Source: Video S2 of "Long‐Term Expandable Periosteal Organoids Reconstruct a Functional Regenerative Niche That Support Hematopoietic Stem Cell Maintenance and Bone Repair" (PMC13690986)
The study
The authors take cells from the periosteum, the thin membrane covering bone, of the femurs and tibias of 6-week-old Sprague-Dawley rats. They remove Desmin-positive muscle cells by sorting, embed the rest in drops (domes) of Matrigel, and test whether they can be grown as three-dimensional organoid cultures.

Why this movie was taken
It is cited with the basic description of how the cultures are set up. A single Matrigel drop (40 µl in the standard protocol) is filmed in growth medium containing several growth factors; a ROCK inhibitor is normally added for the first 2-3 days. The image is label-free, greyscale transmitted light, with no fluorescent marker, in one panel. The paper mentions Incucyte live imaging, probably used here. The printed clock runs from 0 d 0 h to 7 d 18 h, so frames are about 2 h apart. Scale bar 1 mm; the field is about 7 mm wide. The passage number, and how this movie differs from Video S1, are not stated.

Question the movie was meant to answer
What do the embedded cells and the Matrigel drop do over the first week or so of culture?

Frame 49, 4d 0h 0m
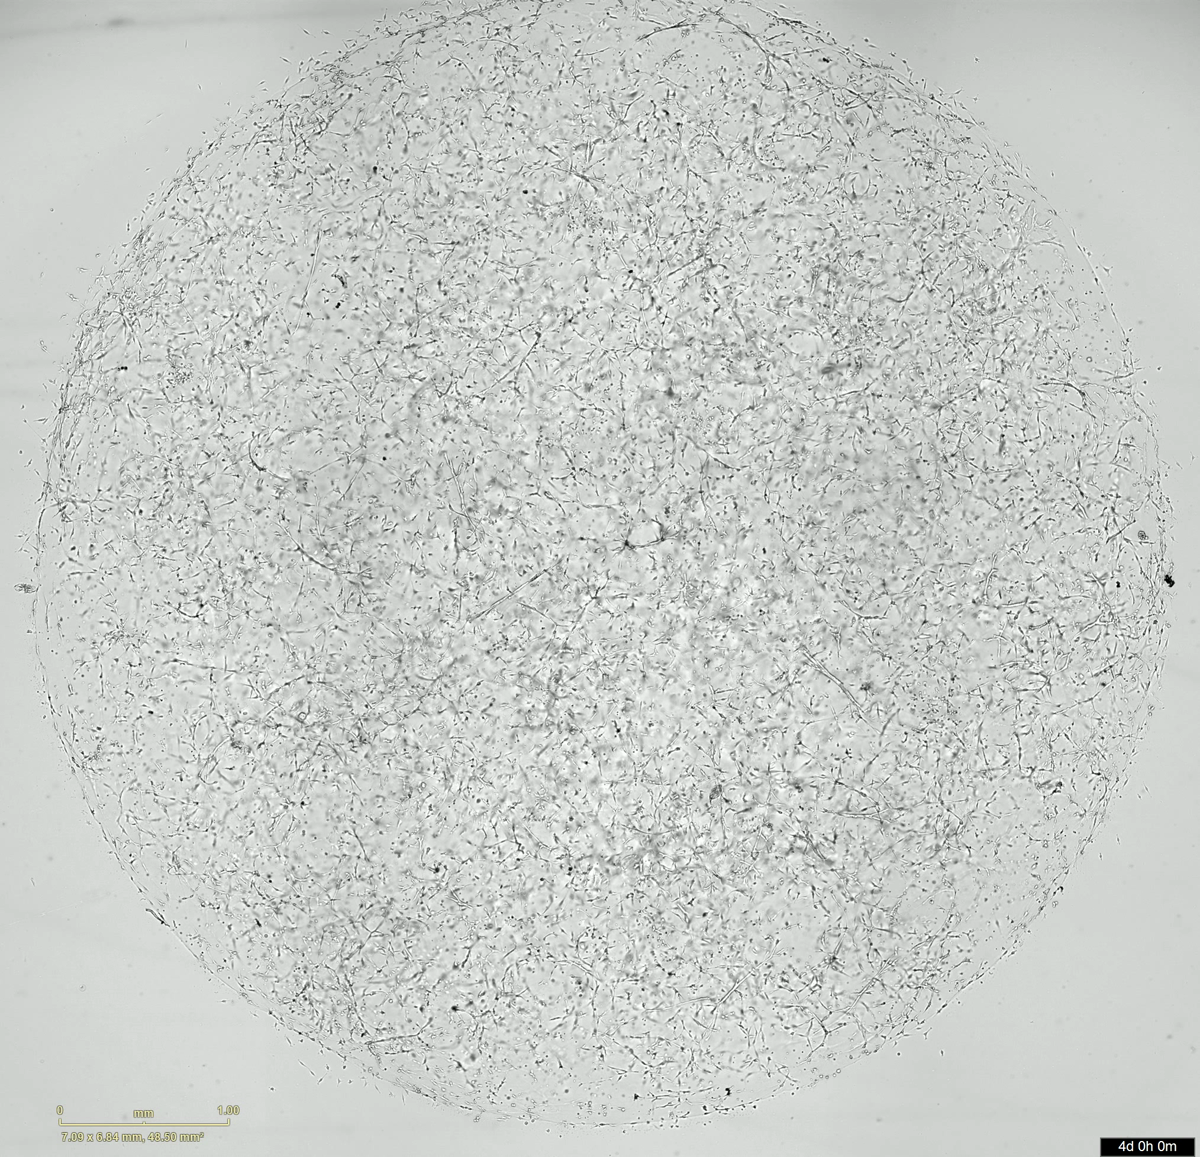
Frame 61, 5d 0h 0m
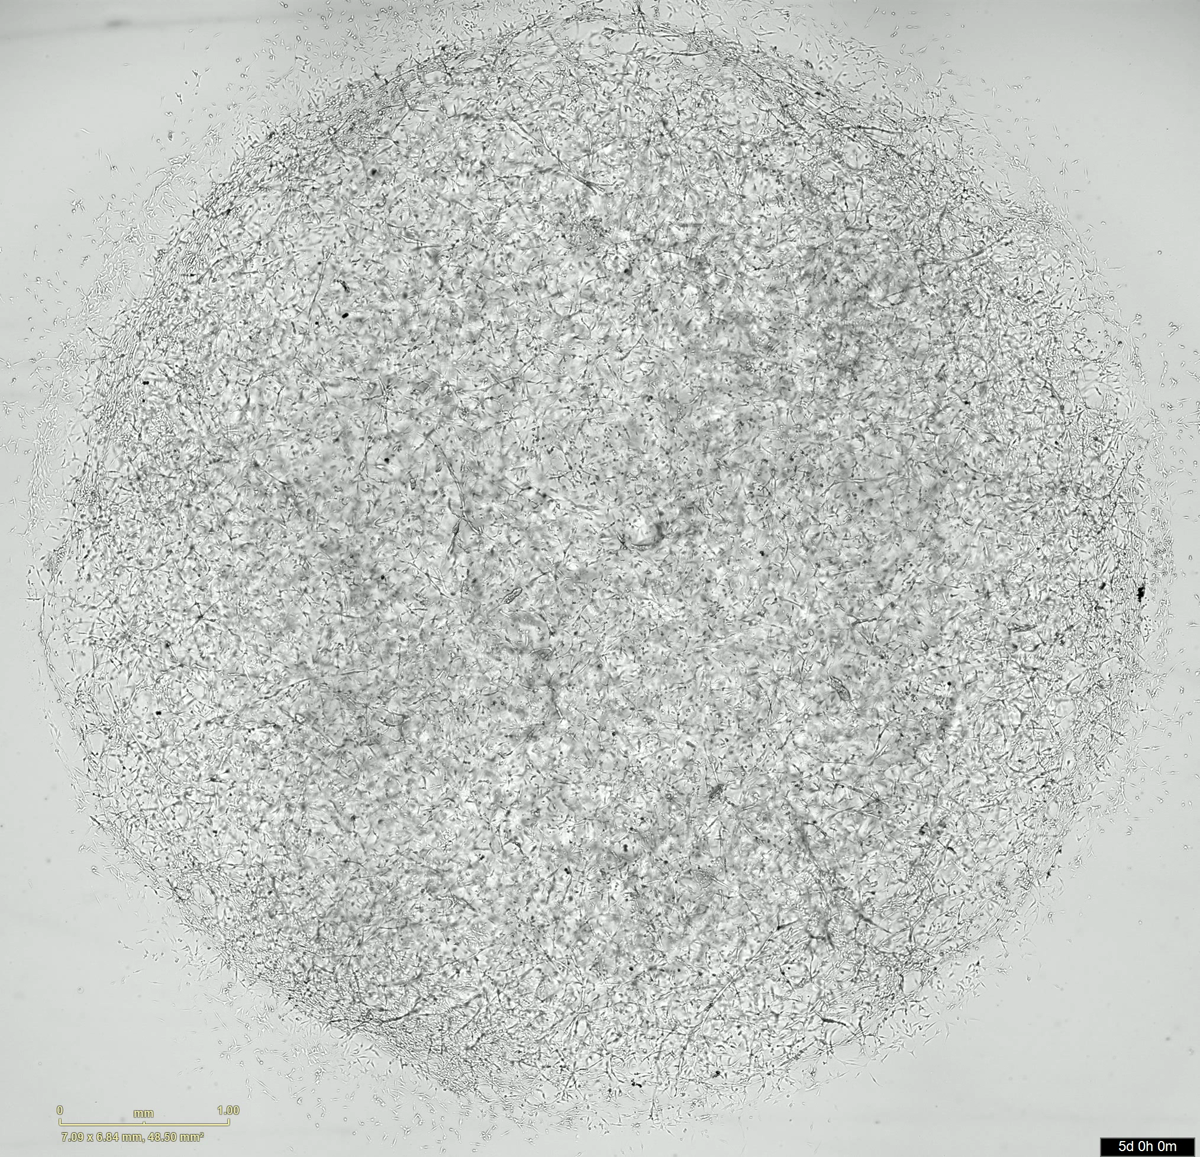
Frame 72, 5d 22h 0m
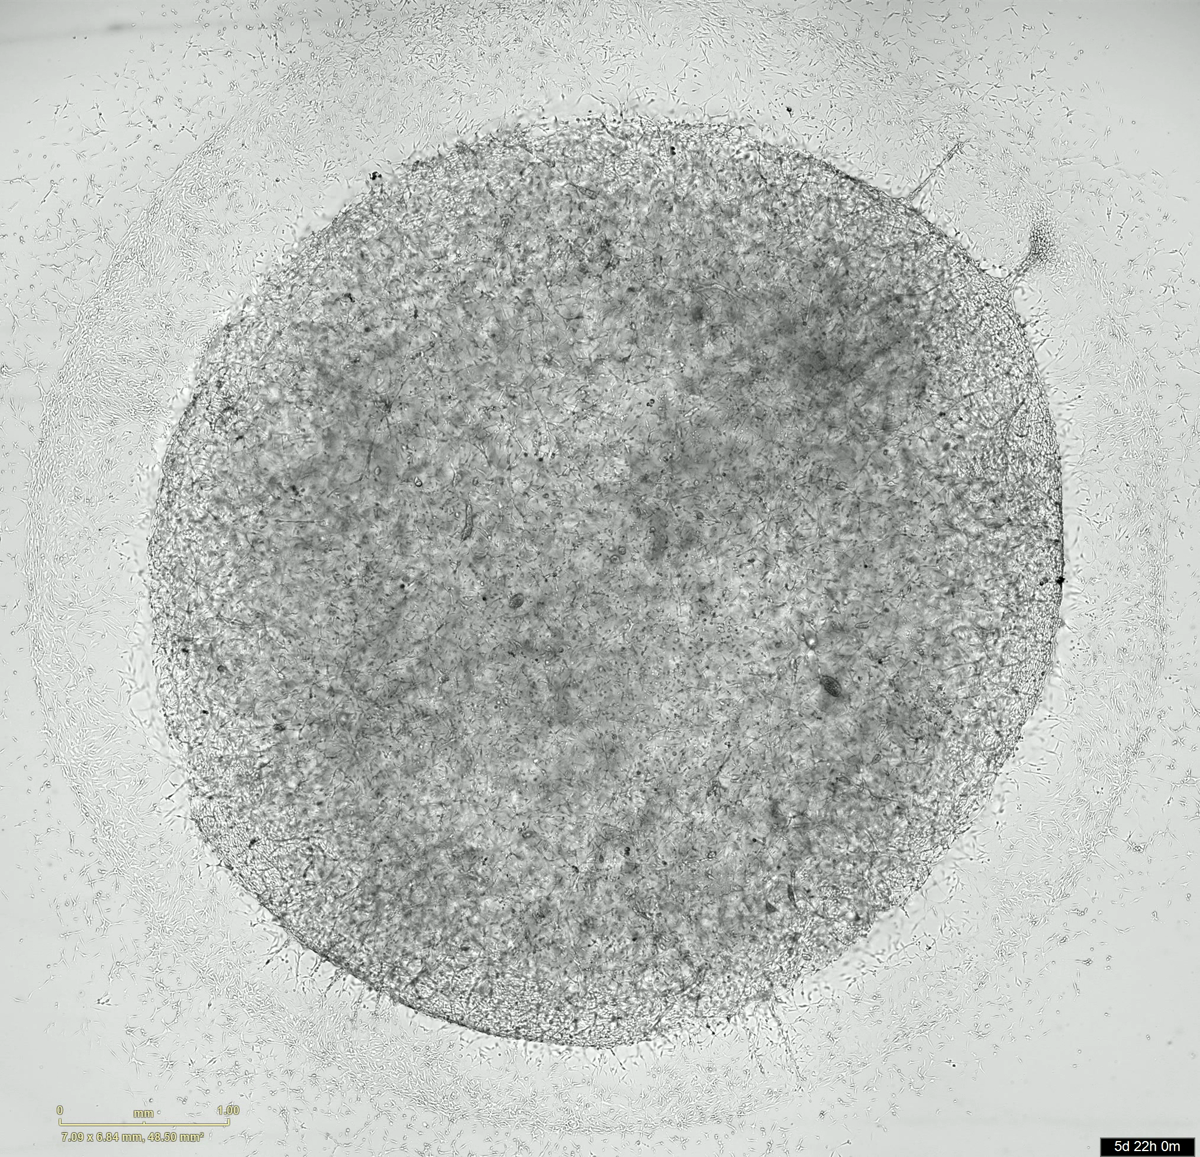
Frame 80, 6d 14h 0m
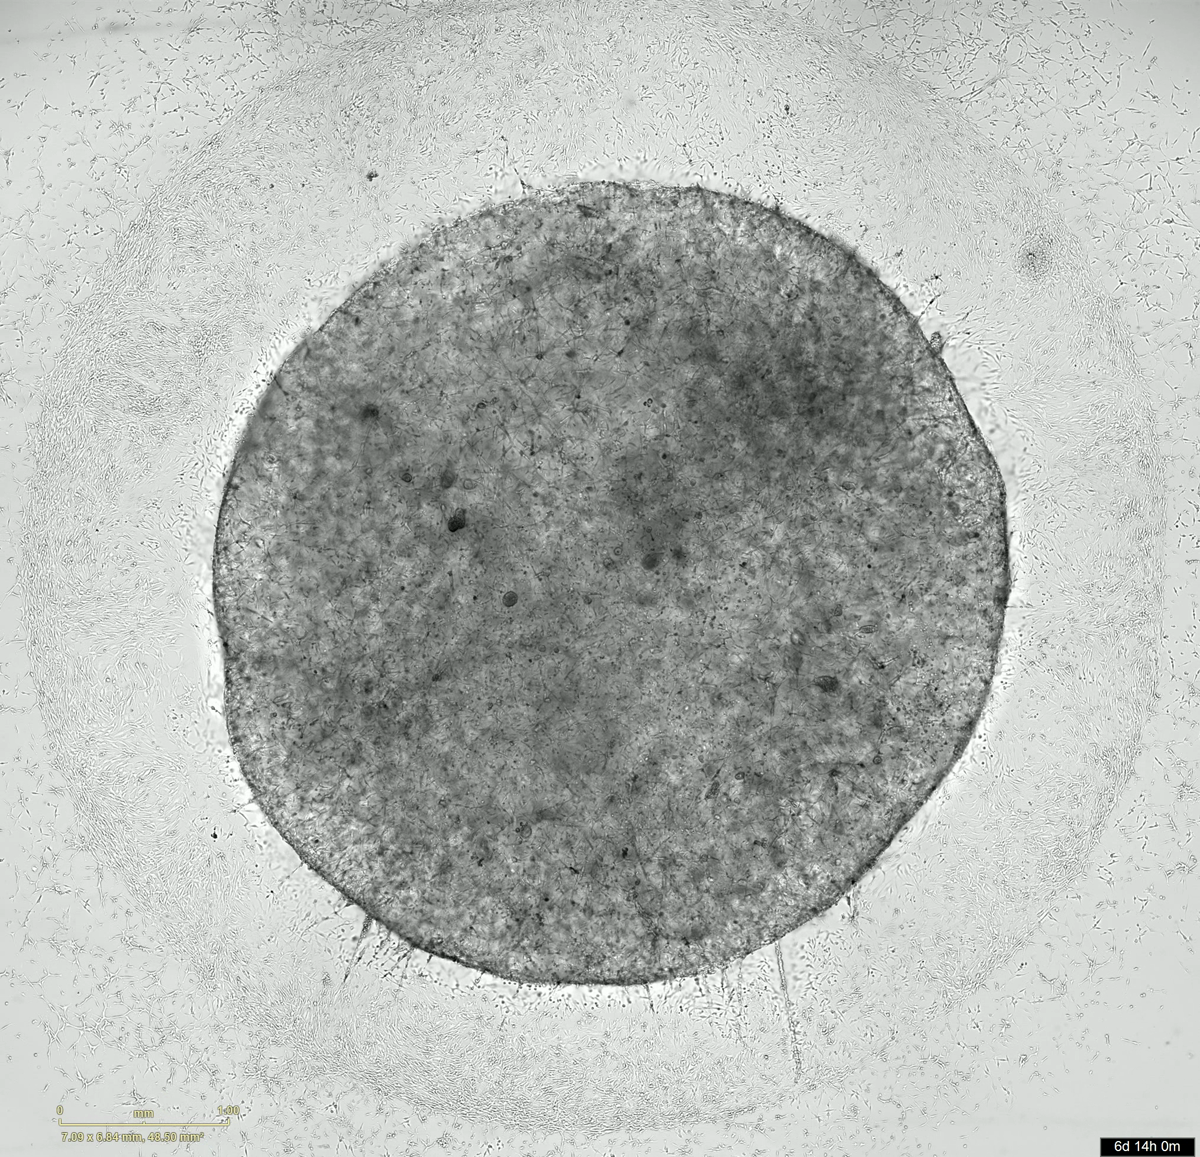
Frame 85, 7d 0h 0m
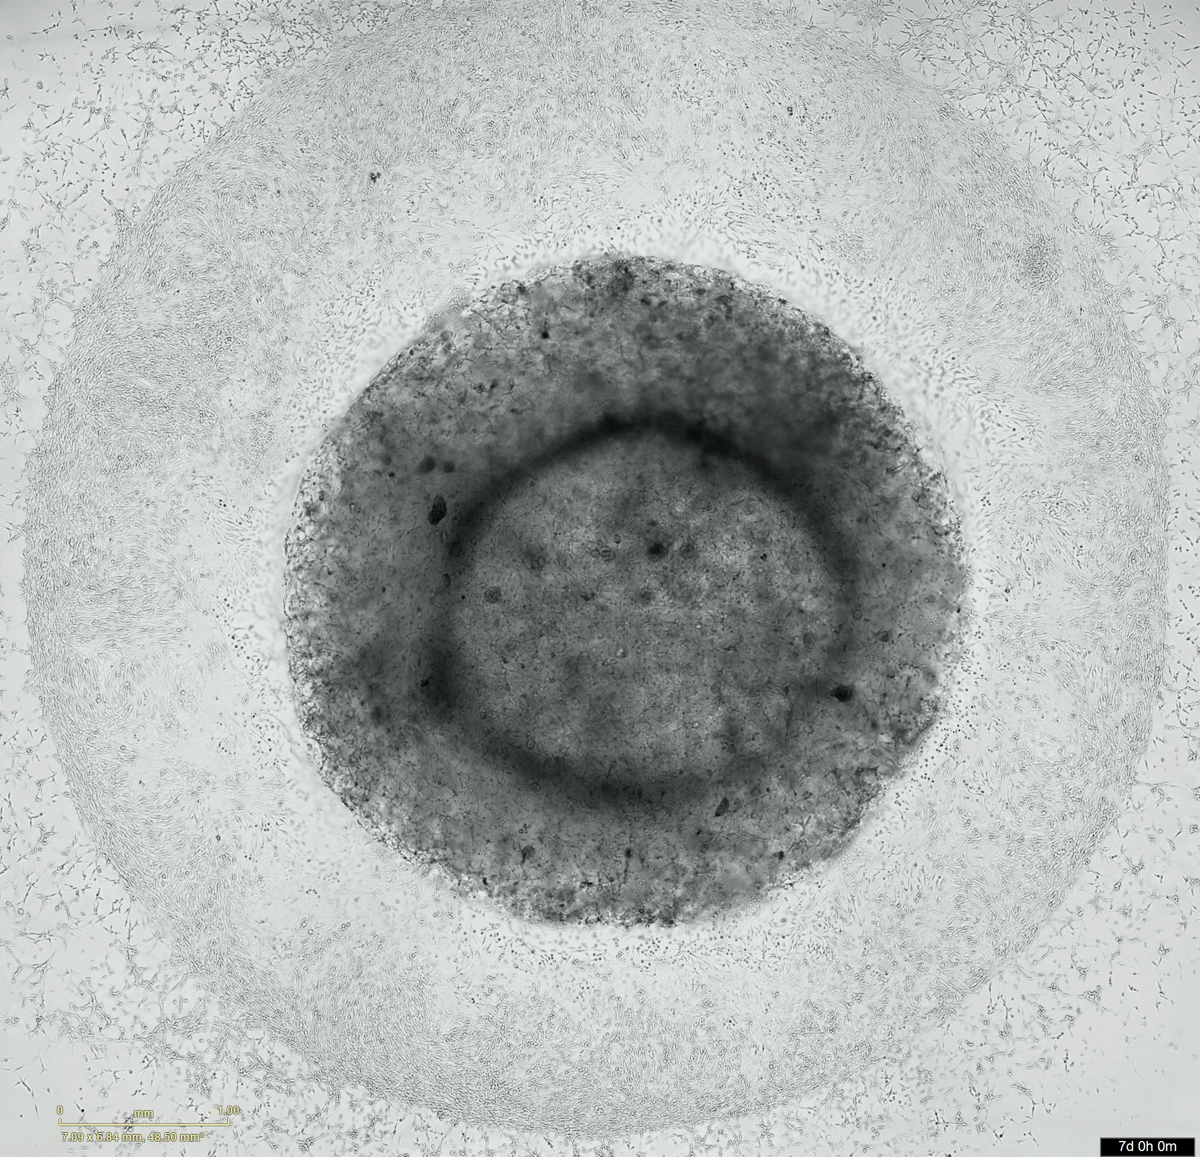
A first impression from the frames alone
Long straight strands draw in to lobed, compact bodies one at a time. Seen: strands appear after the cells have spread, reach about 0.55-0.7 mm, then shorten to about 0.12-0.2 mm. They thicken and pass through a lens shape with lengthwise streaks. One shortens early on day 4, one late on day 4 and a third on days 5-6, so they are not simply following a single drop-wide contraction. Inference: multicellular bundles may lose end anchorage and retract, giving a route to compact bodies by collapse of cords rather than growth from one cell. Shortening myotubes from residual muscle progenitors are an alternative that matters for culture purity. A compact object in this culture is therefore not automatically a clonal organoid.

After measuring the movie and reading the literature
Some cell strands in gel collapse to bodies
In one filmed gel drop of bone-membrane cells, three strands about 0.6-0.7 mm long each drew in to a compact body of about 0.1-0.2 mm at different times, two of them before the drop itself had shrunk by more than about 2-3%.

The deciding tests of cause and cell identity, such as blocking myosin, staining for muscle and mixing coloured cells, cannot be run on this label-free, single-plane movie. What follows is therefore mainly about shape.

Rat bone-membrane cells were filmed in a Matrigel drop for a week. The authors treat the whole shrinking drop as the organoid and say it does not grow as compact aggregates. Inside this drop, three of three measured strands became compact bodies. One went from 0.61 to 0.30 mm in 8 h on day 4, ending at 0.18 mm; one from 0.71 to 0.13 mm over 18 h; a third, branched, from 0.63 to 0.14 mm over days 5-6. Two shorter strands did the same by eye. Of 16 late-body sites traced back, five came from strands, three did not and eight were unresolved.

The lengths were hand-read by one unblinded reader. An automated measure for two strands falls overall, but it jumps, including one S1 frame at 157 um between longer readings, and S2 is close to background during its collapse. The third strand has no clear automated support.

For two of three strands, most shortening occurred while the drop width had changed only about 2-3%. The third and the two short ones overlapped the rim's inward movement; there the case depends on interior tracking, which gave about 4% change but was not validated on known strain. Two finished bodies kept their separation to within about 3% while the rim moved in by nearly a third.

A cohesive cord contracting is the best explanation. One strand clearly shows separate parallel cells and splayed ends, and another a bulb with thinning tails. Contractile force, loss of anchorage and the cell type are inferred. Shortening muscle cells remain a minority rival.

The first reader contrasted cord collapse with growth from one cell. These need not exclude each other: one of three strands seems to start from one or two cells. In the other two, neighbours join, so no general claim about clonality is made.

Video S1, the only other movie, shows strands and one late arm shortening but no completed collapse.

The text read and both supplements do not report this, but no figure image was available. Shortening of cast mesenchymal rods is known, as are fibroblast cords and aggregates in Matrigel. What remains new is the self-formed, staggered strand-to-body sequence, in one drop.

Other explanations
1. Shortening myotubes or residual myogenic cells, about 15%. For: muscle could not be fully separated mechanically and depletion relied on Desmin; straight smooth strands, especially S1 and S3. Against: separable cells and splayed ends at S2; no skeletal-muscle cluster among the 18 annotated. Not testable here.
2. Tilting or leaving focus, about 5%. Against: continuous intermediates, bulb and tails, bodies staying in focus. No z-stack, so not excluded.
3. Passive shortening with the drop: under 2% for S1 and S2; for S3 (rim about -20% during its collapse) about 5%, since a 78% length loss exceeds it and the local interior changed about 4%.
4. Cells leaving the strand with a remnant left behind, about 10% as a contributor; the crowded field hides it.
5. Endothelial or mural cords regressing, about 5%; endothelial cells are listed and decline early; no marker in the movie.
Percentages overlap because rivals 4 and 5 can coexist with contraction.

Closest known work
Nearest opened: PMC6308197 (passages): rod microtissues of gingival and periodontal ligament cells shorten within 24 h, delayed by PI3K inhibition; it cites Dean and Morgan on tension-modulated shape change. Same: a mesenchymal multicellular rod shortens by itself. Different: rods are cast in non-adhesive agarose.
PMC12524158 (opened, passages): MRC-5 fibroblasts make cords on/in Matrigel, and spheroid-like aggregates at high density, which then sprout. Same: cords and aggregates in Matrigel. Different: there aggregates give cords; here cords become bodies.
Not opened, abstract excerpts only: PMC8507467 (MSC spheroids on a basement-membrane mimic), PMC7648088 (fascia fibroblast swarming), PMC7510461 and PMC6141091 (myotubes in gels).
Left as new: only the self-formed, staggered strand-to-body sequence in periosteal Matrigel culture, seen in one drop. Search matched titles and abstracts, so an earlier report inside a full text could be missed.

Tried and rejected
Dome segmentation failed (diameter appeared to rise) and so did a thresholded rim measure; the rim was read from a kymograph instead. A first null test gave no output; a smaller one gave noisy support. S3 kymograph unclear. Not done: width or volume measurement, blinded or repeated length readings, validation of patch tracking on an imposed strain, exhaustive census, lineage tracking. A general clonal-cord claim was dropped because 2 of 3 strands show joining cells.

